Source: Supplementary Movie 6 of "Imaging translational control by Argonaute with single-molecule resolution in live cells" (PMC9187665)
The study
The authors built a reporter mRNA for living human U2OS cells on which translation and binding of a chosen tethered protein can be followed at single molecules. They use it to test what human Argonaute2 (Ago2) does to translation.

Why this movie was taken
It is one of the long single-mRNA tracks from cells loaded with the reporter and tetherable Ago2; no drug is mentioned. Blue is EGFP-labelled Ago2, which can bind BoxB loops in the reporter; green is translation (Cy3 anti-FLAG Fab on nascent protein). Red is mRNA (JF646 HaloTag-MCP), the colour given for the sister movies. The white circle appears to mark the tracked mRNA. Stated timing: mRNA every 10 s, translation and Ago2 every 100 s, 75 min in total; the file's roughly 54 distinct frames do not clearly fit this. No clock or scale bar is visible in the frames checked; the stated frame size is 1.15 x 1.15 µm, and it is unclear whether this applies to the whole view.

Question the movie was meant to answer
How do the mRNA, translation and Ago2 signals of one tracked reporter behave over time?

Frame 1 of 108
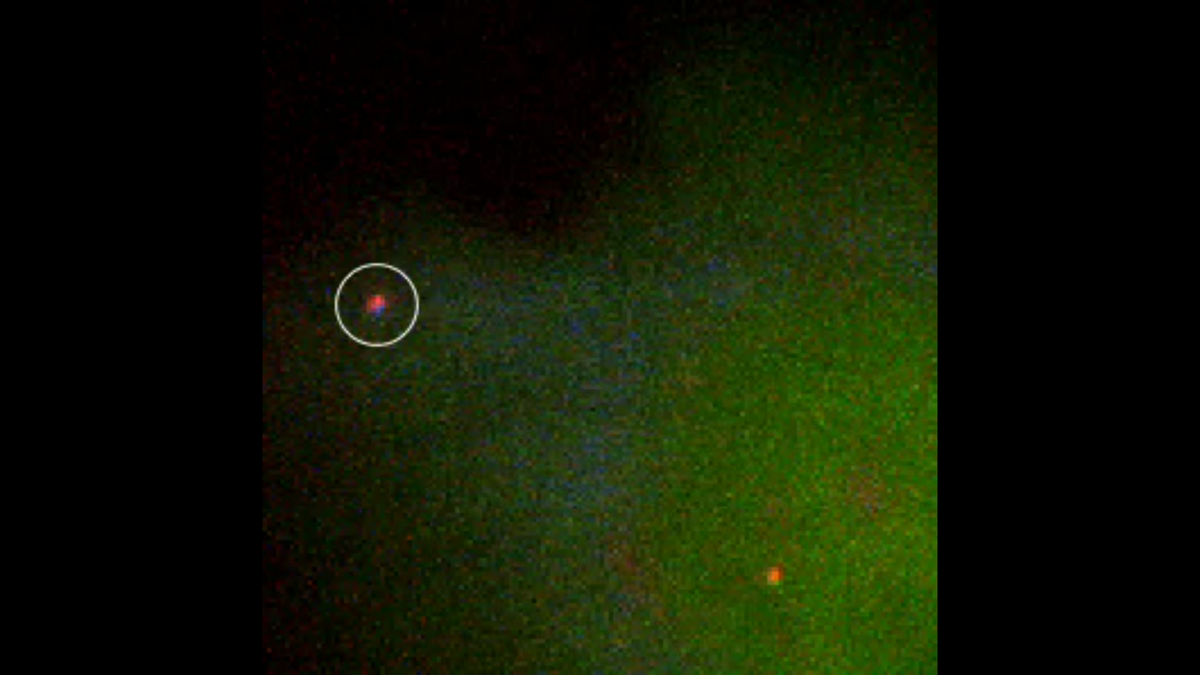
The circled particle is a reporter mRNA in the cytoplasm of a living U2OS cell that already carries Ago2 and is making only a little detectable protein. HaloTag-MCP marks the RNA, while anti-FLAG Fab binds FLAG epitopes as they emerge from ribosomes, so an active mRNA should carry a Fab spot. Ago2 normally finds its targets through a small guide RNA; here it can dock directly on BoxB loops, bypassing that search. In other work, Ago2 recruits TNRC6 proteins and the CCR4-NOT deadenylase, which repress initiation and promote decay. The movie asks how Ago2 occupancy and translation relate on one molecule over time.

At the start, MCP and EGFP-Ago2 nearly coincide in the circle, slightly offset, perhaps from motion or channel misalignment. A faint Fab focus sits on the MCP spot, weak next to the strong MCP but above the dim cytoplasm around it, so a few ribosomes are probably loaded despite Ago2. A single view cannot tell a repressed mRNA from one that has just begun translating. The particle lies in dim, probably thin cytoplasm near the cell edge. A second mRNA deeper in the cell carries Fab signal without obvious Ago2, possibly translation, though free Fab is abundant there. Diffuse Ago2 is strongest beside that Fab-rich region, which is probably the nucleus.

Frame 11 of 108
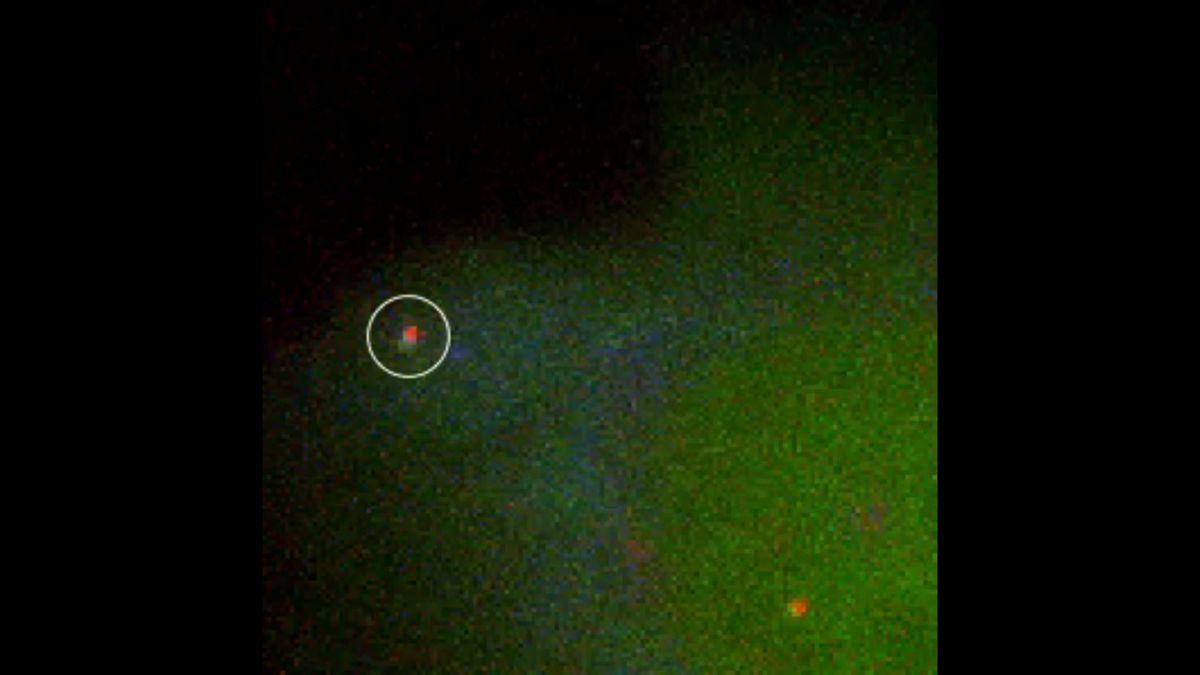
The tracked mRNA keeps its Ago2 and gains Fab, so more nascent protein is probably building up on it even though Ago2 is docked. A Fab focus stays with the MCP spot in nearly every view and is clear from the second onward, and Fab rises relative to MCP to about twice its starting level. Repeated signal at the same moving RNA is hard to explain as background flicker, so ribosomes are probably loading; clearer focus cannot explain it all, since MCP does not rise in step. EGFP-Ago2 remains beside MCP as the RNA wanders, so the two are probably bound rather than passing by chance, though Ago2 is somewhat dimmer by the end. Ago2 lies on nearly the same side of the RNA each time, by about one camera pixel, which points to a small fixed shift between channels with motion between exposures adding to it.

The RNA swings out toward the cell periphery, deeper, and back, without sustained direction, as expected of confined diffusion. The second mRNA mostly drifts slowly, perhaps with the cell, and may be anchored or more hindered. It still carries Fab without clear Ago2.

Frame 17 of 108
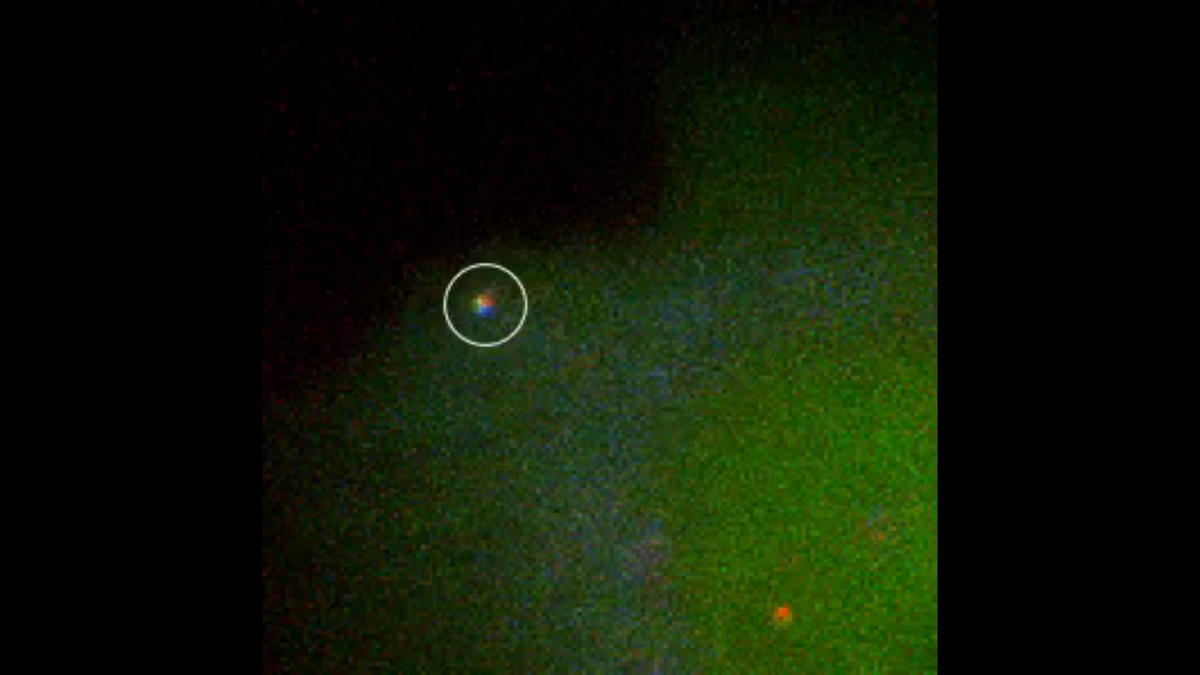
The tracked mRNA now carries ribosomes and Ago2 at the same time, so docking of Ago2 has not silenced it. The Fab focus persists beside the MCP spot in every view and strengthens, both in itself and relative to MCP, and by the end Fab, MCP and EGFP-Ago2 meet in one compact particle with Fab the brightest so far. Nascent chains are therefore accumulating rather than dwindling. Ago2 was faint at first, then returned beside the RNA and is now distinct, so its earlier dimming was not lasting loss. Fresh Ago2 may have filled empty BoxB loops, or the particle may simply have moved back into focus. That Fab and Ago2 rise together argues against immediate silencing, but it fits either partial repression or repression that takes longer to develop, because no Ago2-free state of this mRNA was seen for comparison.

The cell margin draws inward here, and the mRNA first nears it and then shifts inward, so retracting cytoplasm probably carries it in part. The second mRNA moves less and still carries variable Fab without clear Ago2.

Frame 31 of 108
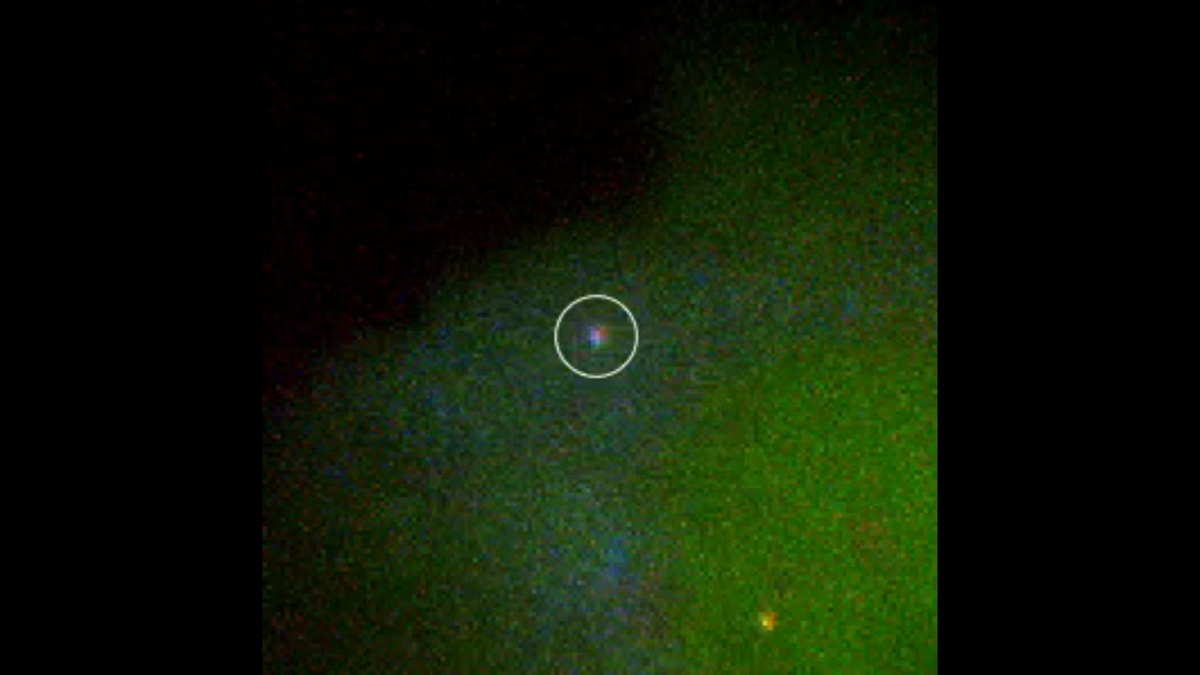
The tracked reporter goes on holding Ago2 together with nascent protein, so coexistence looks like a lasting state rather than a brief step toward silencing. A Fab focus is present in every view, varying by about a third around a plateau without building or fading, as expected if new ribosomes load about as often as others finish. Whether Ago2 already lowers that rate cannot be judged without an Ago2-free stretch, and the signal does not count ribosomes. EGFP-Ago2 touches the MCP spot throughout. Late in the interval it dims and sits beside a mixed MCP-Fab focus, then is compact and bright again, so this was probably motion or focus, not release.

The RNA creeps along the cell margin, then shifts deeper in one larger step, roughly 2 µm if the camera pixel is about 0.13 µm, as the nearby edge draws back a little and smooths. Ago2, Fab and MCP make that move together, which strengthens the case for binding.

The second mRNA ends with more Fab relative to MCP, perhaps from added nascent chains or simply dimmer MCP. Diffuse Ago2 is low where free Fab is high, which favours the nucleus over thick cytoplasm; that mRNA probably lies above or below it.

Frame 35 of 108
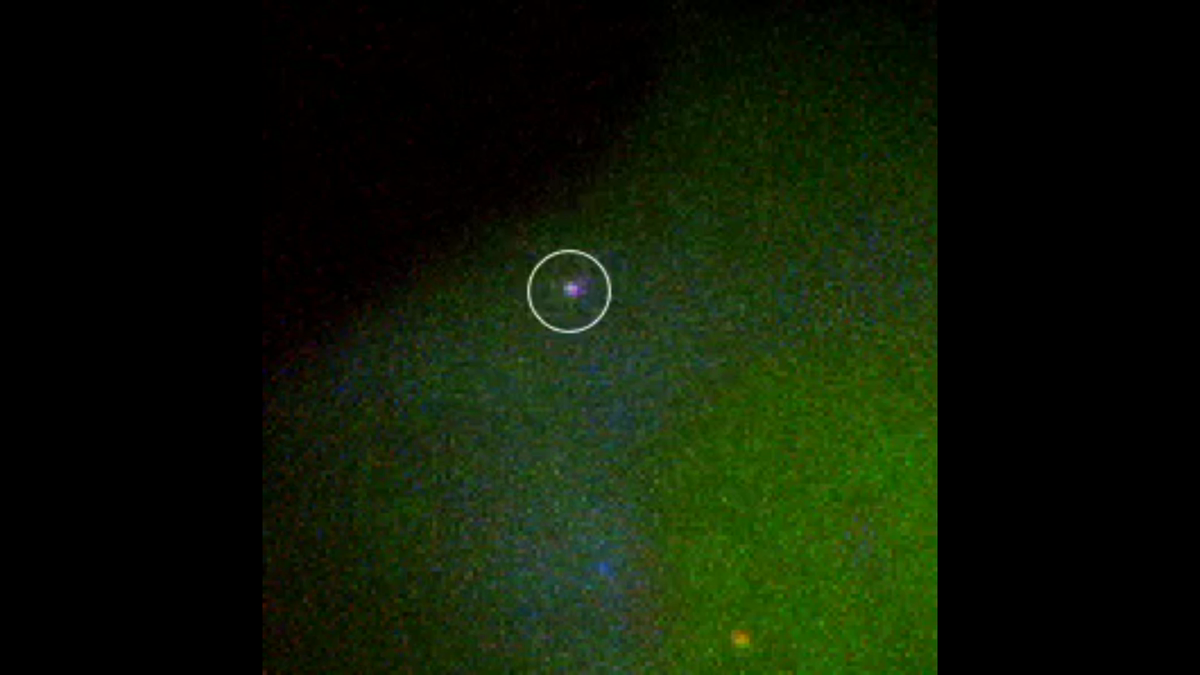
The tracked reporter keeps both Ago2 and its nascent protein, so their coexistence has not visibly shifted; Fab stays near its plateau and EGFP-Ago2 is strong. Ago2, Fab and MCP separate slightly midway, then overlap again in one compact particle. Because all three travel together, this looks like the complex moving between exposures rather than Ago2 or nascent chains being released.

The RNA moves toward the cell margin, reversing its recent step inward. The margin itself advances and its notch straightens, so spreading cytoplasm may carry the RNA, with diffusion adding to it. The second mRNA shifts the other way, which rules out drift of the whole field as the only cause. Its Fab falls relative to MCP, undoing the earlier gain, so that gain was probably fluctuation rather than lasting translational activation.

Deeper in the Ago2-rich cytoplasm, a small Ago2 focus without clear MCP stands out at the end. It could be Ago2 on endogenous RNA or in a P-body, but it is too intermittent to identify.

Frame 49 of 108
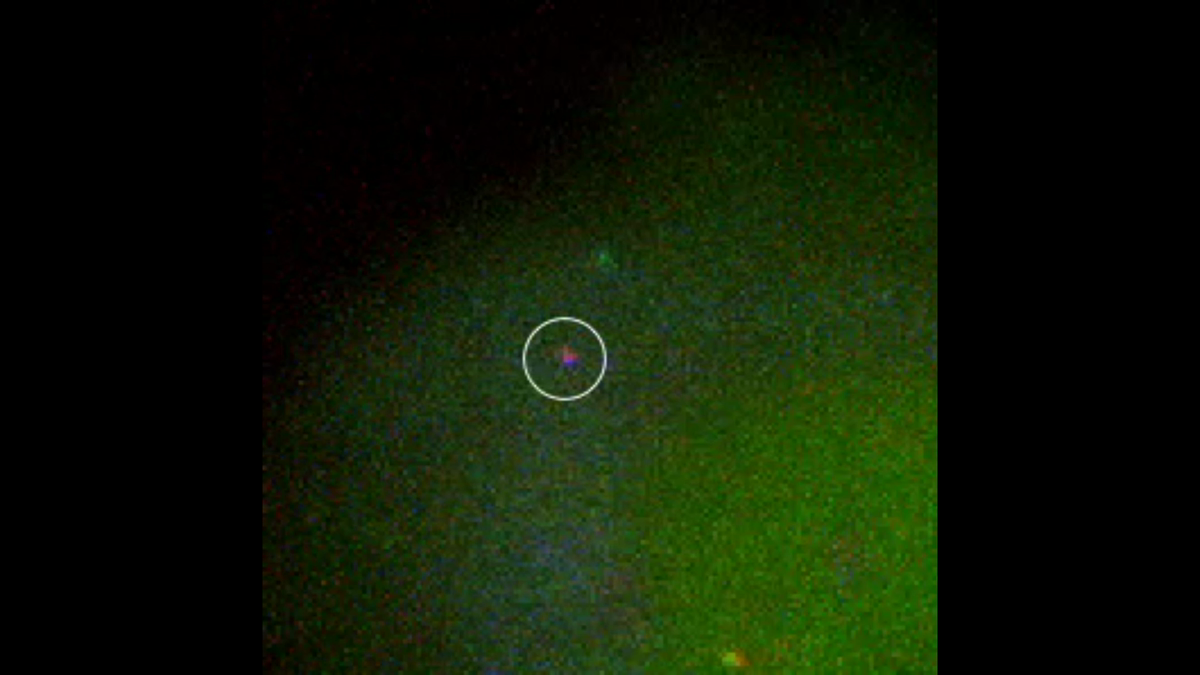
The tracked reporter abruptly parts from its translation signal while Ago2 stays bound, in what looks like a splitting event; the authors describe this movie as a rare one. Up to the fifth view of the interval Fab, MCP and EGFP-Ago2 form one particle with Fab near its plateau. In the next view the Fab focus is gone from the RNA, down to background, while MCP and Ago2 remain. In that same view a Fab focus of similar brightness, without clear MCP or Ago2, appears nearer the cell margin, where no such focus stood before, and it persists into the last view.

The coincidence favours nascent chains leaving with something other than the MCP- and Ago2-bearing RNA. Cleavage upstream of the BoxB and MS2 arrays would do this, leaving ribosomes on a 5′ fragment; two reporters separating would also fit. The foci are already about 4 µm apart when first resolved, if the camera pixel is about 0.13 µm, so the parting itself falls between exposures. Ribosome run-off with chance arrival of another particle remains possible.

A bright Ago2 focus without MCP persists deeper in the cytoplasm for several views before fading, more like a P-body than this reporter. The RNA moves inward early, then lingers, while the margin spreads outward. The second mRNA keeps its Fab, so the loss is not general.

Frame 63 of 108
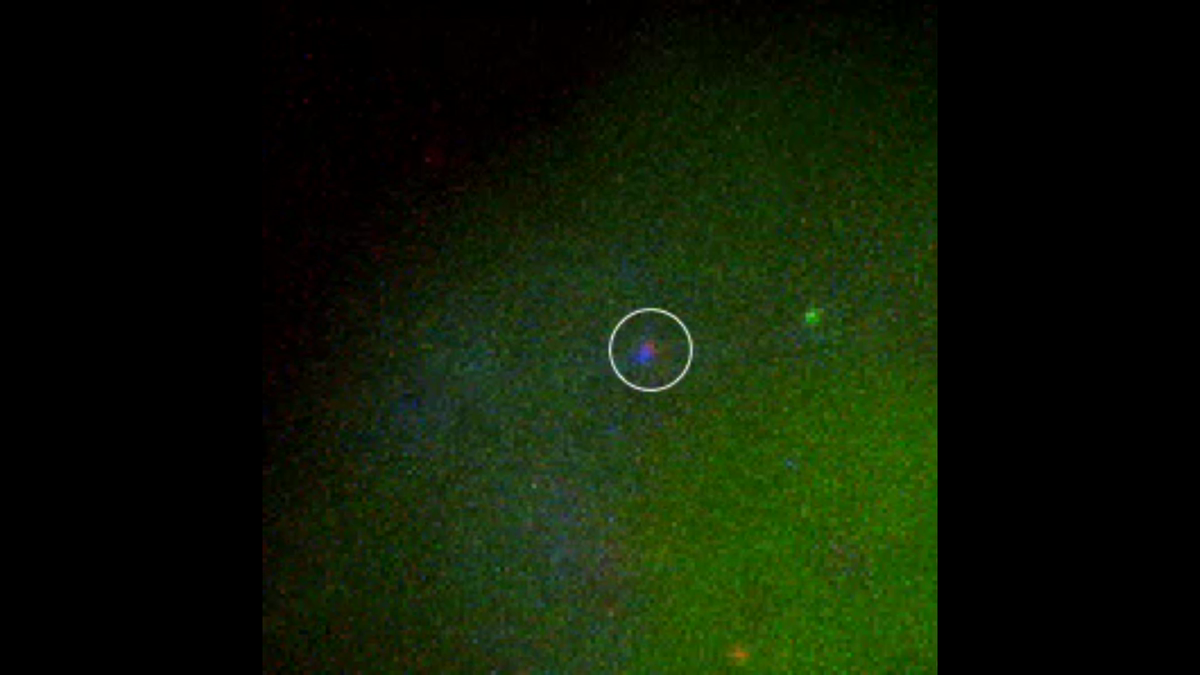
The tracked reporter now looks translationally silent while Ago2 stays bound, so the loss of Fab was lasting rather than a flicker. No clear Fab focus returns to it through the interval. EGFP-Ago2 remains at the particle, even when MCP briefly fades, and ends compact and distinct beside the RNA. If the earlier parting was cleavage, this particle would be the 3′ part of the transcript, silent because its coding region is gone; if it is still whole, Ago2-blocked initiation would look the same. MCP persists in either case, so it cannot report an intact RNA. Both signals move inward together, so Ago2 is travelling with its RNA.

The separate Fab focus comes within about 2 µm of the silent RNA without merging, then moves deeper in a larger step and grows brighter. Its persistence shows Fab detection has not failed, and its independent path argues against attachment to the tracked reporter now, though not against an origin there. In other work KDM5B reporters elongate at roughly 3–13 amino acids per second (PMC6816579), so loaded ribosomes should clear in about 2 to 10 minutes. The focus outlasts the short end of that range, so it may still be translating, or be stalled ribosomes or a protein aggregate. The second mRNA ends with less Fab relative to MCP, which weakens its use as a steady translating comparison; its earlier loss reversed.

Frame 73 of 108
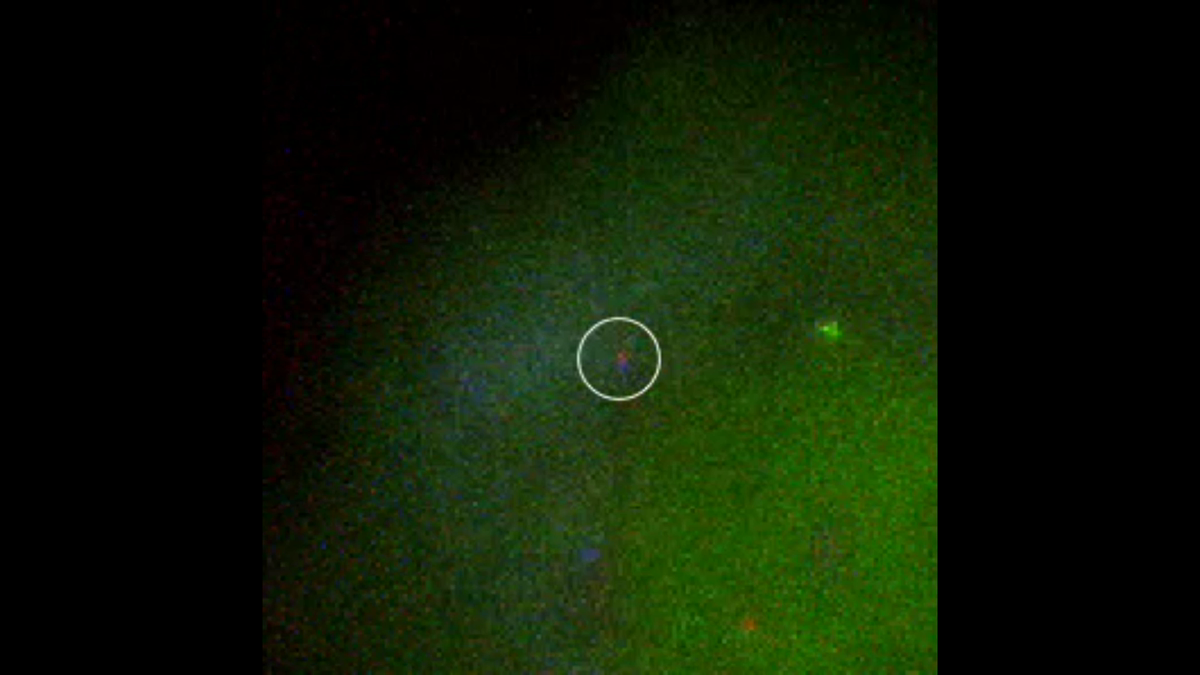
The tracked reporter stays translationally silent, with Ago2 apparently still bound but giving a weaker signal. EGFP-Ago2 is bright beside MCP at first, shrinks, and is barely above background near the end, where MCP is also dim. Some Ago2 may have left the BoxB loops, but the paired dimming makes defocus or bleaching just as likely, and a trace of Ago2 still touches the RNA. The particle turns pale and mixed once, a possible flicker of Fab that does not last, so translation has not resumed. The RNA shifts modestly toward the Ago2-rich cytoplasm and remains detectable.

The second mRNA loses more Fab relative to MCP without gaining visible Ago2. Its ribosome load may be falling naturally, which cautions that Fab loss alone does not prove Ago2 repression. The separate Fab focus stays bright, so detection still works.

An Ago2 focus without clear MCP becomes distinct in the deeper cytoplasm over several views, possibly Ago2 on endogenous RNA or in a P-body.

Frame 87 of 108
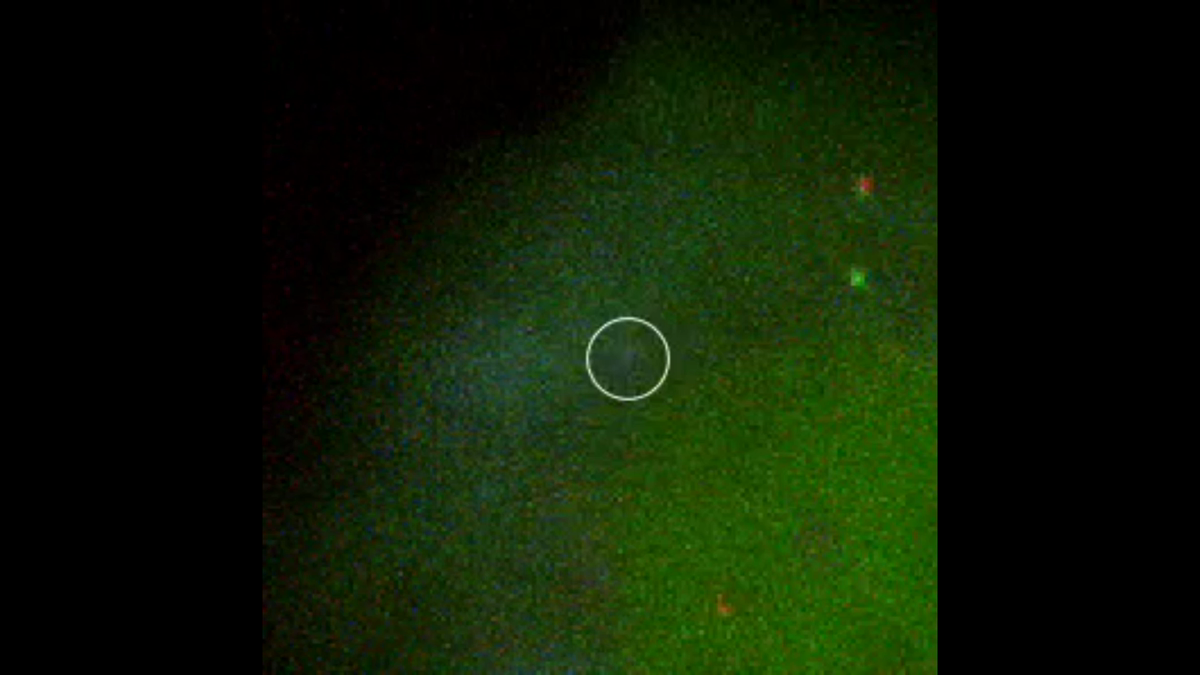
The tracked reporter keeps Ago2 and stays translationally silent for most of the interval, then disappears from view. EGFP-Ago2 recovers beside MCP and becomes bright again without a clear Fab focus, so the earlier dimming was probably fluctuation rather than lasting release.

Near the end, an Ago2 focus stays at the old site while the circle shifts deeper onto a barely visible trace of MCP. That could be Ago2 separating from its RNA, but more likely MCP is too dim to follow and the track is misplaced. In the last view the circle is back near the old site and holds only faint haze. Decay after prolonged repression would fit, as would defocus or rapid movement away; loss of both signals cannot decide.

A new MCP spot, with slight adjoining Fab, appears near the separate Fab focus, probably another mRNA entering focus. It and the persistent second mRNA show that MCP detection still works. The deeper Ago2 focus fades, so it too was transient or left focus.

